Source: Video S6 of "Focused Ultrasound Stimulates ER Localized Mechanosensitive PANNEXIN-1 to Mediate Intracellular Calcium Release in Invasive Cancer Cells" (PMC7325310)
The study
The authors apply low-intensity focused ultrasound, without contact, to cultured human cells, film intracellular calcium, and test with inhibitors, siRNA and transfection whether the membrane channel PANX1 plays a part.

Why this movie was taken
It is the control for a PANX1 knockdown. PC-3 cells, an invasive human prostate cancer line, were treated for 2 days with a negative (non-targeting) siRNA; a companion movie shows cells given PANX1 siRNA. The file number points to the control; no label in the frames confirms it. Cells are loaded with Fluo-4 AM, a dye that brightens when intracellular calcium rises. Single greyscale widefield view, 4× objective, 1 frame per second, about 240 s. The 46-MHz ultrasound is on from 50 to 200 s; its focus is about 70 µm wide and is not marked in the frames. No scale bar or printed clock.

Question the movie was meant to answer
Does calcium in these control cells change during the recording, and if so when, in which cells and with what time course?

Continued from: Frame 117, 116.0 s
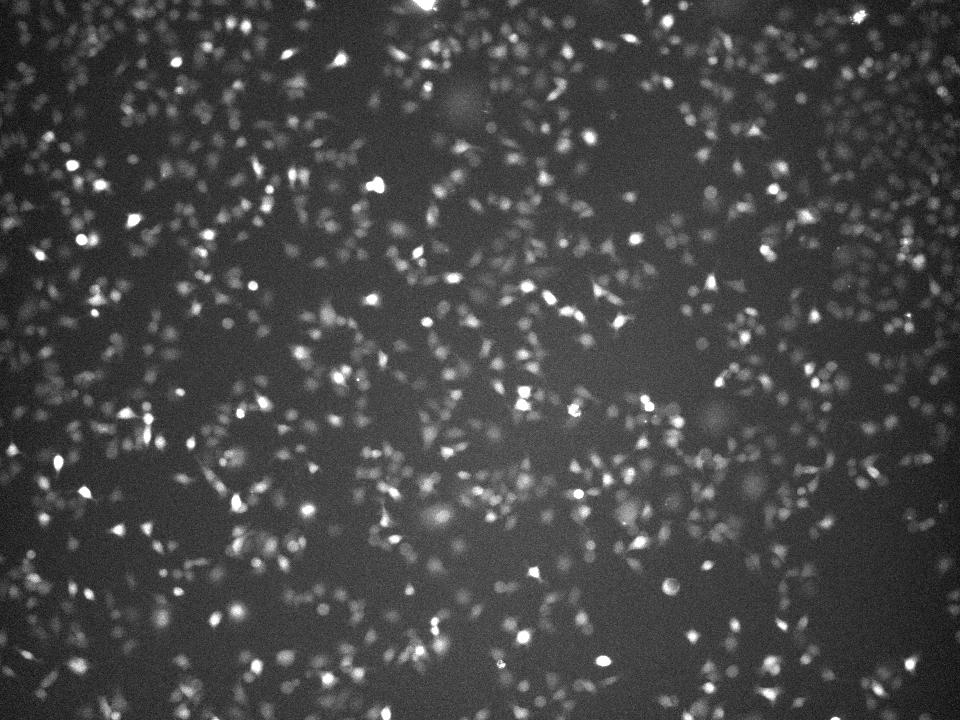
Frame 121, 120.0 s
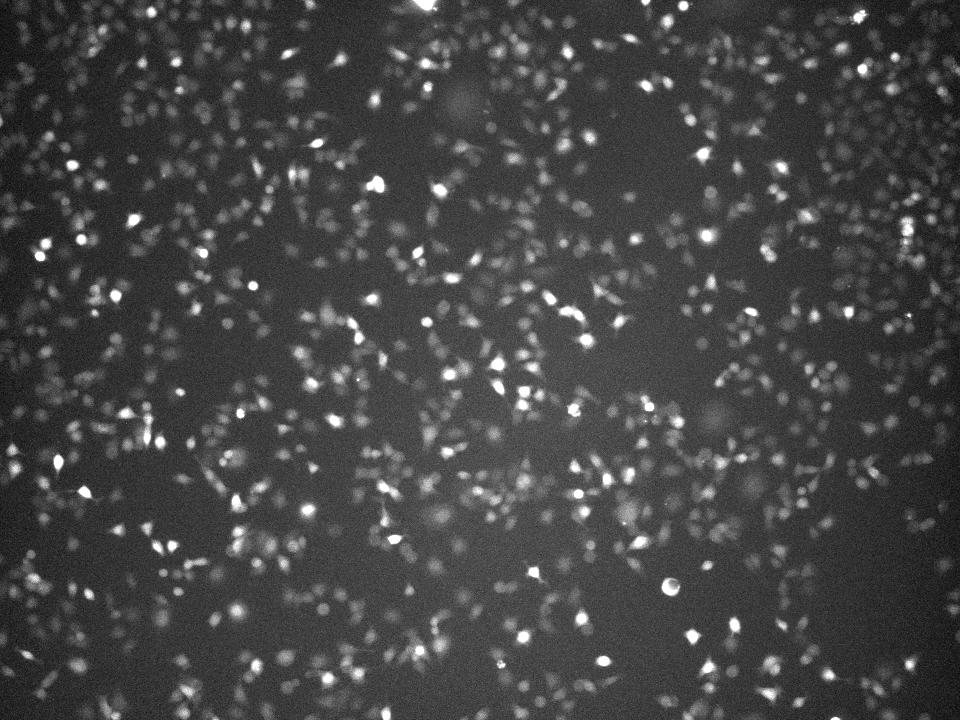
The control cells keep firing asynchronously under continuing ultrasound, and one shows a clear rhythm. The big rounded lower-right-centre cell, which began rising at about 63 s and 88 s, starts a third rise at about 115 s and is bright by 117-119 s. Intervals of 25 and 27 s, with return near baseline between, fit IP3-driven oscillation with store refilling; repeated calcium entry or pulses of ATP could still drive it.

In the chain just right of centre, the next cell along brightens at 118-119 s, after its neighbours. All this follows an earlier response of the same chain in the first wave, so these are repeat rises, and nearby cells in general do not follow each other more often than chance. Local relay through ATP is therefore possible here but unproven. Well-separated cells rise almost together at 117-118 s, including one in the upper centre, one right of centre and a short column in the upper-right patch, so no single wave links them.

Several left-hand cells fade meanwhile, as does the lower-central blurred body after its second rise, showing it too clears calcium.

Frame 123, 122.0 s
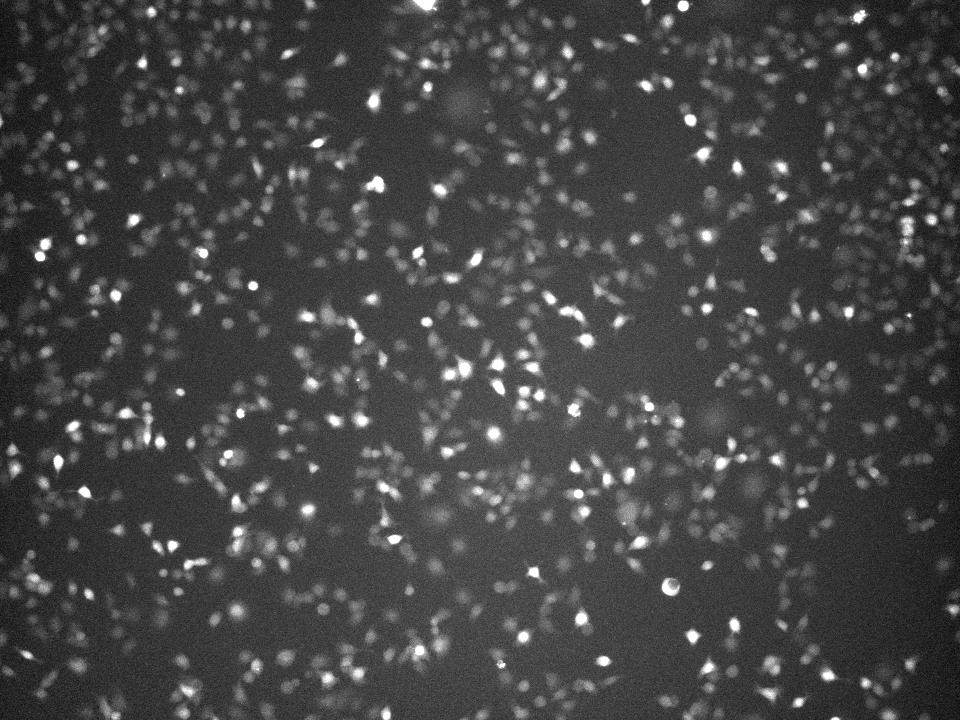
The control cells produce another small group of rises, 72 s into the ultrasound, while others recover, so the number active stays near 22%. In the centre, a cell touching an already bright one rises at 121 s and is very bright by 122 s. A cell beside a bright pair to its right does the same, as does another just left of centre, next to a bright neighbour. Cells flanking the column that lit up in the upper-right patch also brighten. Essentially all the rises of these two seconds are repeats in cells that fired earlier in the stimulation.

Firing beside active cells invites the idea of short-range relay through ATP or gap junctions. In a dish where about a fifth of cells are active, however, bright neighbours are expected by chance, and adjacent cells have followed each other no more often than that. In earlier work on PC-3 cells, ultrasound waves persisted before gap junctions could form [PMC5545605]. Independent oscillators under a shared, lasting stimulus are the simpler reading, and cells without a bright neighbour, including one in the lower centre and one right of the upper centre, rise in the same two seconds.

Several cells along the upper and lower margins dim meanwhile, so pumps keep clearing calcium as others fire.

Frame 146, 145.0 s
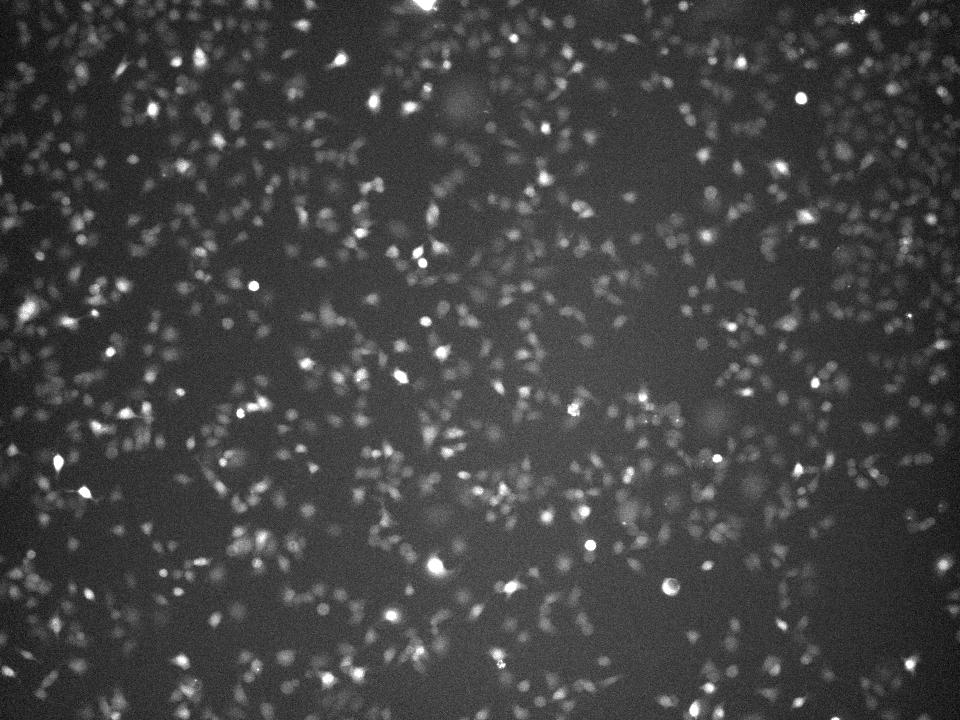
The control population keeps moving toward recovery with the ultrasound still on: active cells fall from about 22% at 122 s to 13% at 145 s, while single cells and small groups go on firing in turn. Of about 200 rises beginning in this span, fewer than one in twenty are first responses, so firing continues as repeats in cells already recruited. Most of the central group lit at 122 s fades over about 126-134 s, as does a large rounded cell just below it. The bright upper pair in the upper-right-patch column fades by 130 s, just as lower members of the same column brighten, so its cells take turns rather than firing as a unit.

Left of centre, one cell in a loose group is bright by 137 s, its neighbours on the left by 141 s, and another cell on the other side by 145 s, when the first has faded. This stepwise order could be relay through ATP, but neighbours across the dish do not show such sequences more often than chance. Isolated cells, such as one beside the upper-right patch bright by 141 s, fire without active neighbours. The big rounded lower-right-centre cell begins a fourth rise at about 143 s, 28 s after its third, consistent with steady store refilling.

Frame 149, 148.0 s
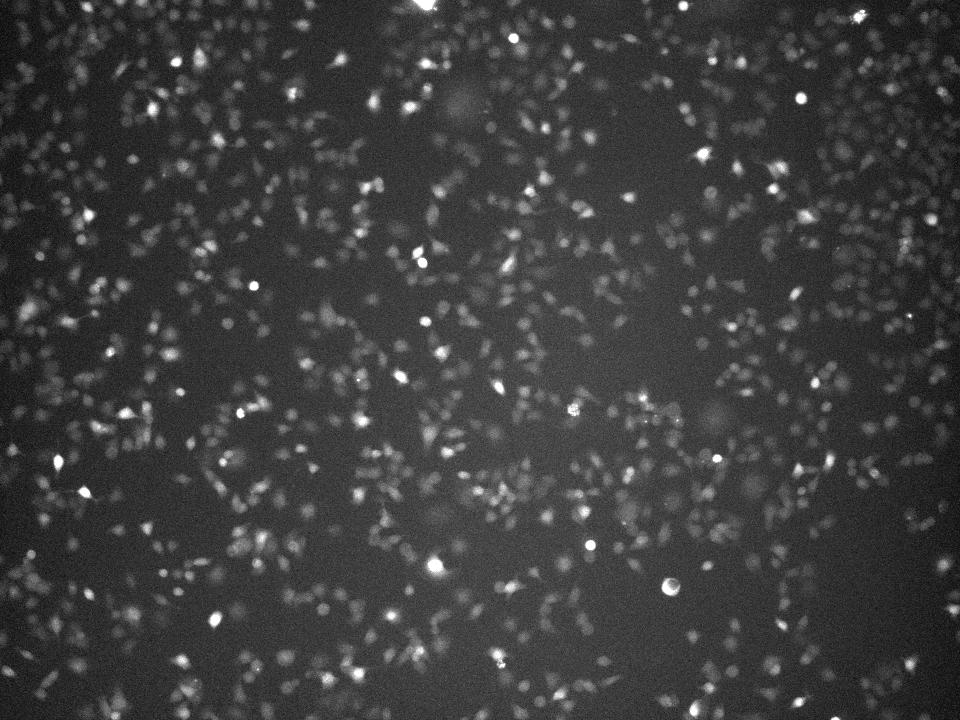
The control cells keep trading places under continuing ultrasound, with recoveries only slightly ahead of new rises over these three seconds, so each cell's calcium is still being set by its own release, entry and pumping. A lower-left cell, an elongated cell in the centre and one left of the upper-right patch become bright by 147 s. Another elongated cell, above the centre, starts rising at about 147 s and is brighter still at 148 s. These cells are far apart and have no travelling front between them. None of the rises in this span is a cell's first, so they are better explained as cells repeating on separate rhythms under a lasting stimulus than as high-threshold cells being recruited late.

Near the upper-right patch, one cell brightens by 148 s just as its bright neighbour fades. A single pair cannot show local relay, and such pairs are no commoner than chance. Several cells bright at 145 s, including one in the upper left and others along the left and lower margins, have dimmed, so clearance is already under way there within seconds. Almost 100 s into stimulation, the firing has thinned but not stopped.

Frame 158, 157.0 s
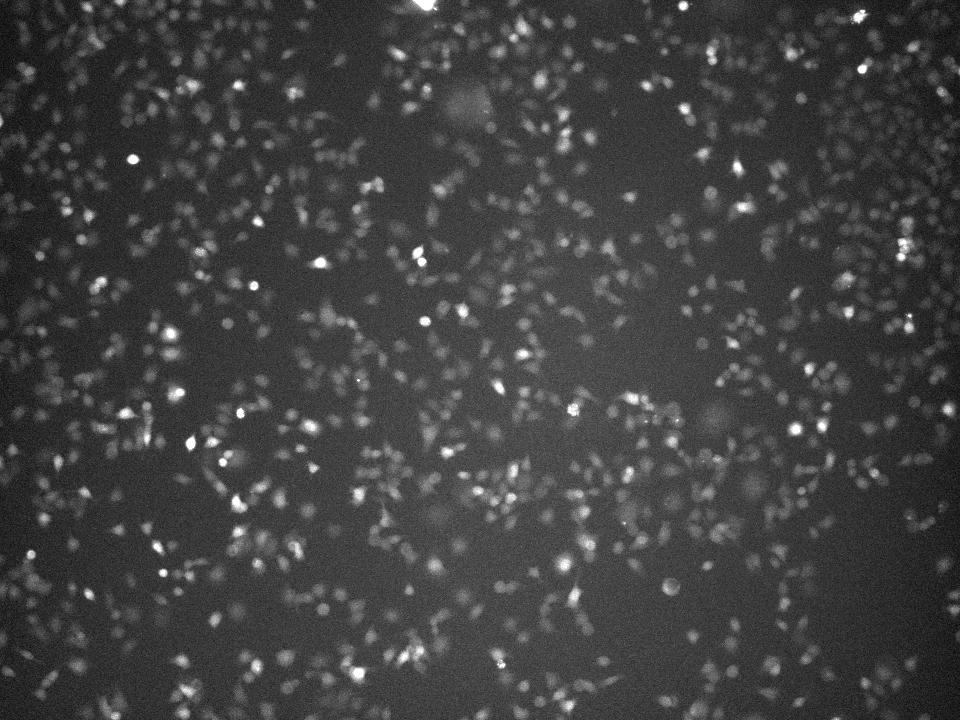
The control cells are still firing and recovering in turn more than 100 s into the ultrasound, with about a tenth of them active at once and every rise in this span a repeat. A column in the upper-right patch brightens again over about 151-157 s, but member by member: its top cell, last bright at about 119-122 s, returns near 153 s, while a lower one that had fired near 130-133 s is bright again by 155-157 s. These cells have regained the ability to respond within about 25-35 s, consistent with store refilling and IP3-receptor recovery. The big rounded lower-right-centre cell is bright at 148 s and fades between about 152 and 158 s, ending its fourth transient; its rises have begun 25-28 s apart.

Just left of that patch, one cell is bright at 148 s, the next by 150 s, and another just below by 154-156 s as the first fades. Local ATP relay or chance timing could give this, and nearby cells overall show no excess of such sequences. An isolated cell nearby peaks around 150-152 s without active neighbours and fades by 156 s. Scattered rises on the left likewise show no shared front, so separate rhythms under a lasting stimulus remain the likely account.

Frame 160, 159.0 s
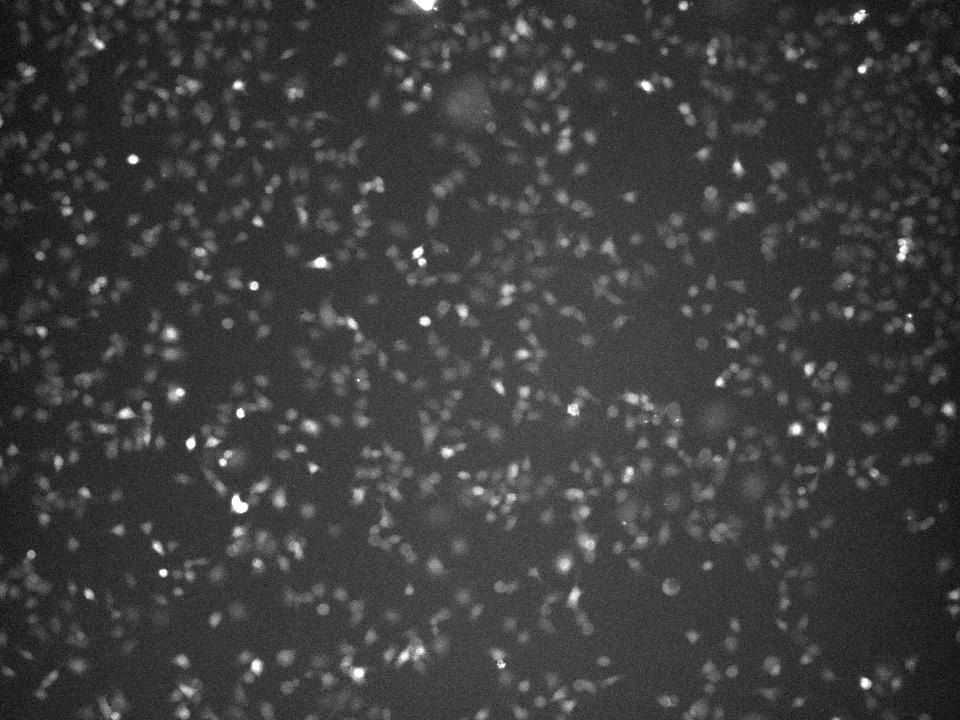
The control cells are still switching on individually almost 110 s into the ultrasound, while earlier responders clear their calcium. A lone cell near the lower-right corner goes from dim at 158 s to very bright at 159 s with no bright neighbour. It is not a newcomer: it fired in the first wave near 63 s and again near 89 and 124 s, so this is its fourth rise, after intervals of about 25-35 s. So abrupt a rise, repeated without neighbours, fits regenerative release through IP3 receptors on the cell's own cycle, or sudden channel opening, rather than a relayed wave.

In the lower left, a bent cell or touching pair, already bright at 157 s, climbs until it probably saturates the signal, hiding its true peak; it too has fired repeatedly. The cells beside it do not follow within these two seconds, so even strong calcium does not promptly recruit neighbours; they may be refractory, poorly coupled or slower to respond to ATP. A cell in a chain left of centre rises more gradually over the same interval.

Several bright cells in the upper right-centre, centre and left dim slightly, consistent with continuing clearance.

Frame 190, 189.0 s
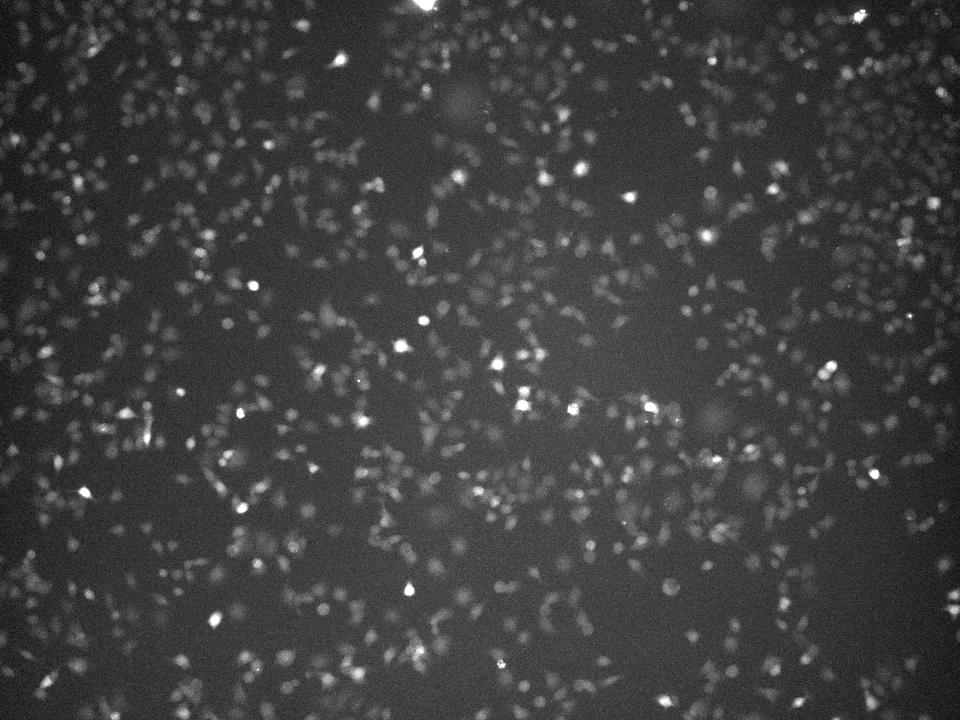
The control cells have become asynchronous repeat firers under continuing ultrasound, while overall activity still declines, to about 6% of cells at 189 s. Right of upper centre, two isolated cells are bright at 164 s, dim through most of 169-184 s, and bright again at 187-189 s. A third neighbour climbs over 164-168 s, clears by 174-179 s and returns by 187-189 s. Although they look synchronous here, two of these cells have kept different rhythms since the first wave, one repeating about every 15-21 s and another about every 16-23 s, so they are separate oscillators that happen to coincide. The big rounded lower-right-centre cell rises for a fifth time at about 170 s and is dim again by 184-186 s; its rises have begun 25-28 s apart.

Such regular spacing, with return to near baseline between, fits calcium oscillations: IP3-driven release, pumping, store refilling and receptor recovery, probably sustained by the continuing stimulus. PANX1-ATP-P2 signalling is one candidate for that drive, and repeated calcium entry remains possible.

The saturated lower-left cell clears between 164 and 169 s, so even that very large rise was reversible.

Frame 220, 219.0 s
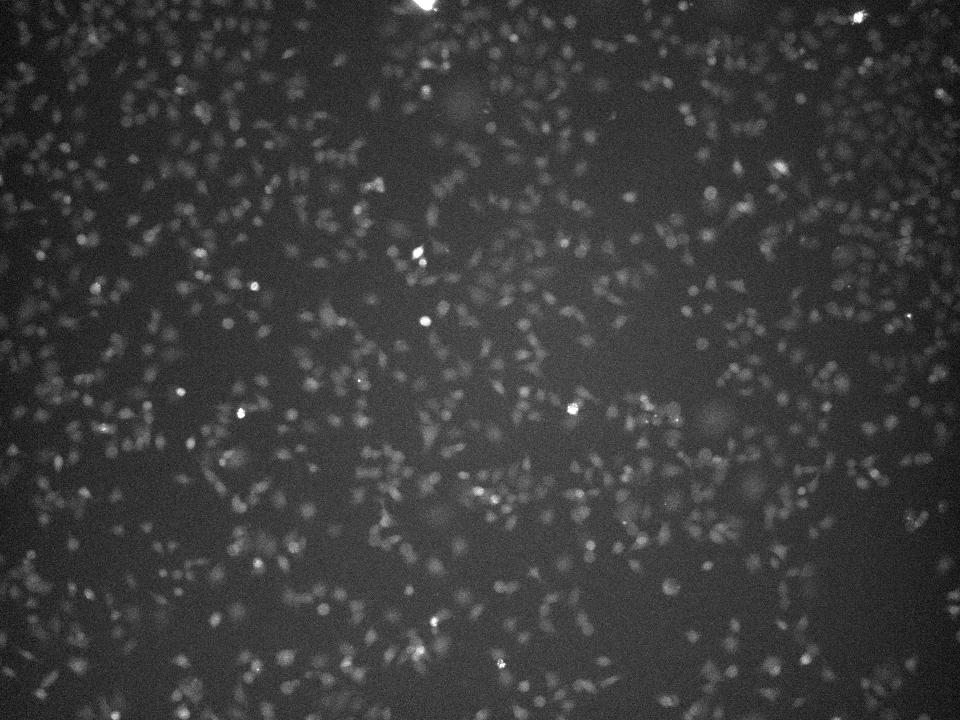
The control cells lose most of their calcium firing once the ultrasound stops at 200 s, so the oscillations appear to need continuing stimulation. At 199-200 s the bright rounded cell that had jumped at ultrasound onset starts slipping part of the way back, a mechanical sign that the force or flow has ended. New rises continue at about 4 per second for roughly 6 s, halve by 205-209 s, and almost cease after 213 s. Active cells, about 50 at shutdown, fall to 17 at 214 s and 4 at 219 s. The big rounded lower-right-centre cell, on its sixth rise since about 195 s, clears by 210 s, and one isolated cell right of upper centre fires again by 204 s, 16 s after its last rise.

Near the upper-right patch a cell rises over 204-209 s beside an already bright neighbour. This 10-15 s tail would fit leftover ATP or IP3 being cleared while pumps restore calcium. Run-down explains the slow thinning before shutdown, but poorly explains so abrupt a stop.

A rare late rise at the patch margin may belong to the tail or resemble pre-ultrasound activity. The compact cells bright since the start stay bright, so theirs is not an ultrasound response. Whether the firing needs PANX1 can only be judged against the knockdown.

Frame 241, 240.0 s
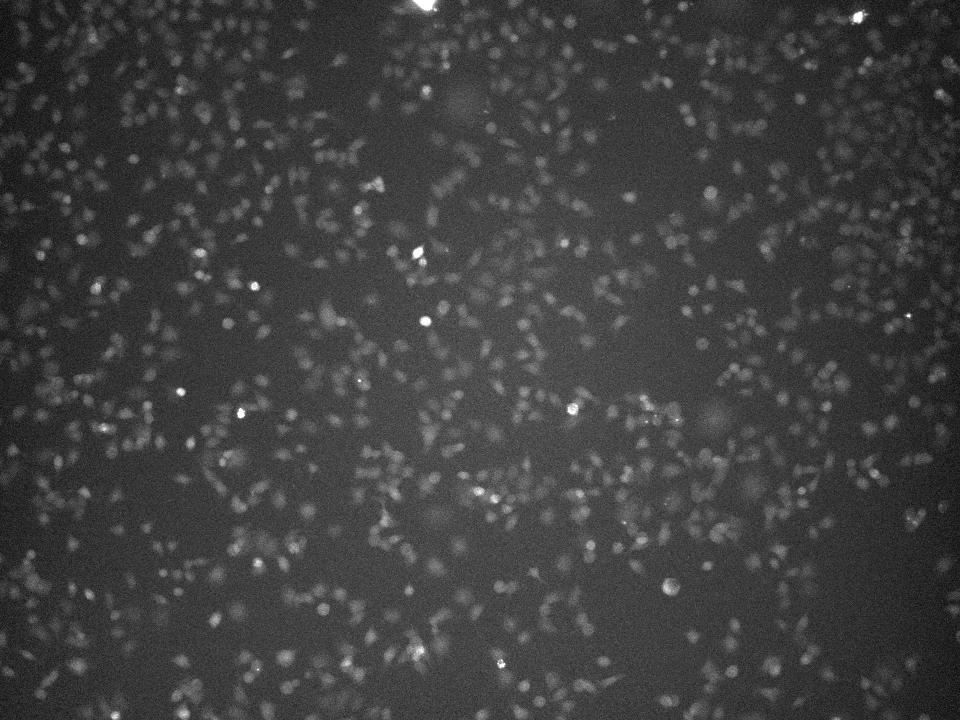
The control cells are now almost back to resting calcium, and they stay there: 20-40 s after the ultrasound ended, only one to four of more than 900 cells are active at a time and just two clear new rises are found. The cell at the inner margin of the upper-right patch, bright at 219 s, clears by about 226 s. One isolated cell right of upper centre, which fired about every 15-21 s during the ultrasound, rises once more at 230 s, 26 s after its last, with no response from its neighbours. Pumps and stores therefore still work, while the drive that kept many cells firing has gone.

The big rounded lower-right-centre cell, so regular during stimulation, manages only a small bump near 228 s and a weak rise under way at 240 s. That looks like an oscillator losing its drive as IP3 or ATP runs down, though ordinary spontaneous firing is possible.

Overall, calcium rises in close to nine in ten cells during stimulation, starting about 10 s after onset, crests near 75 s, continues as declining asynchronous repeat spikes, and stops within about 20 s of shutdown. Slow run-down during stimulation is likely too, and the role of PANX1 needs the knockdown comparison.

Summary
PC-3 cells keep cytosolic calcium low by pumping it out of the cell or into the ER, so a brief release or entry gives a transient Fluo-4 rise. Before 50 s nearly all rest quietly, with two sporadic transients. About 10 s into the ultrasound, scattered cells fire. By 65 s about 200 are active, the centre leading and the left (69 s) and upper left (74 s) following, without a sharp front. A rise takes about 3-5 s, whereas recruitment takes over 10 s, as if a building trigger met different thresholds. After a crest near 75 s, with half the cells active, the number falls under continuing ultrasound, and rises after about 100 s are mostly repeats, typically about 10 s wide. Firing nearly stops within 20 s of shutdown. Probably shear or ATP drives IP3-receptor release, with PANX1 a possible ATP source, but this movie tests none of these steps.

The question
Yes. Calcium rises in about 85-88% of the detected control cells during ultrasound, far beyond a 70-µm focus. Timing is clear: quiet at 0-50 s, first responders at 55-60 s, mass recruitment at 61-75 s, crest near 75 s, about 22% active at 116 s, 12% at 148 s, 5% at 199 s, and near rest at 219-240 s. All regions take part; the crowded upper-right patch is slower, but about four in five of its cells eventually respond. The sudden loss of firing after 200 s ties it to the stimulus, although there is no sham run and slow run-down probably adds to the decline. By the same measure, the companion movie that its file number marks as the PANX1 knockdown has about 22-25% responders, first after about 75 s, while untreated PC-3 cells have 86-90%. That supports a PANX1 role, but these are single movies with different dye brightness.

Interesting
1. Many cells oscillate. About half show two or more rises and a quarter three or more, most often 25-50 s apart. The big rounded lower-right-centre cell rises six times during stimulation, 25-28 s apart, which suggests IP3-driven cycles of release and refilling. Confident of the repeats, moderately sure of the mechanism; a companion movie with the IP3-receptor blocker xestospongin C has only 6-9% responders. Test: calcium-free medium, and store depletion with thapsigargin.

2. Neighbours do not pass the later firing along. After about 80 s, cells within two cell widths follow each other within 1-3 s no more often than chance, although relay in even one rise in ten would have shown. The first wave could hold a little relay. This favours independent oscillators under a shared drive; in other PC-3 work the spread was attributed to a diffusible signal, not gap junctions [PMC5545605]. Fairly sure of the result, less of the drive. Test: apyrase, P2 blockers, and flow across the dish.

3. Most cells look as bright and similarly shaped at 240 s as at 0 s, so they probably kept their dye and were not grossly torn. That argues against lasting membrane rupture but not against brief small pores. Moderately sure. Test: propidium iodide uptake during stimulation, then viability a day later.

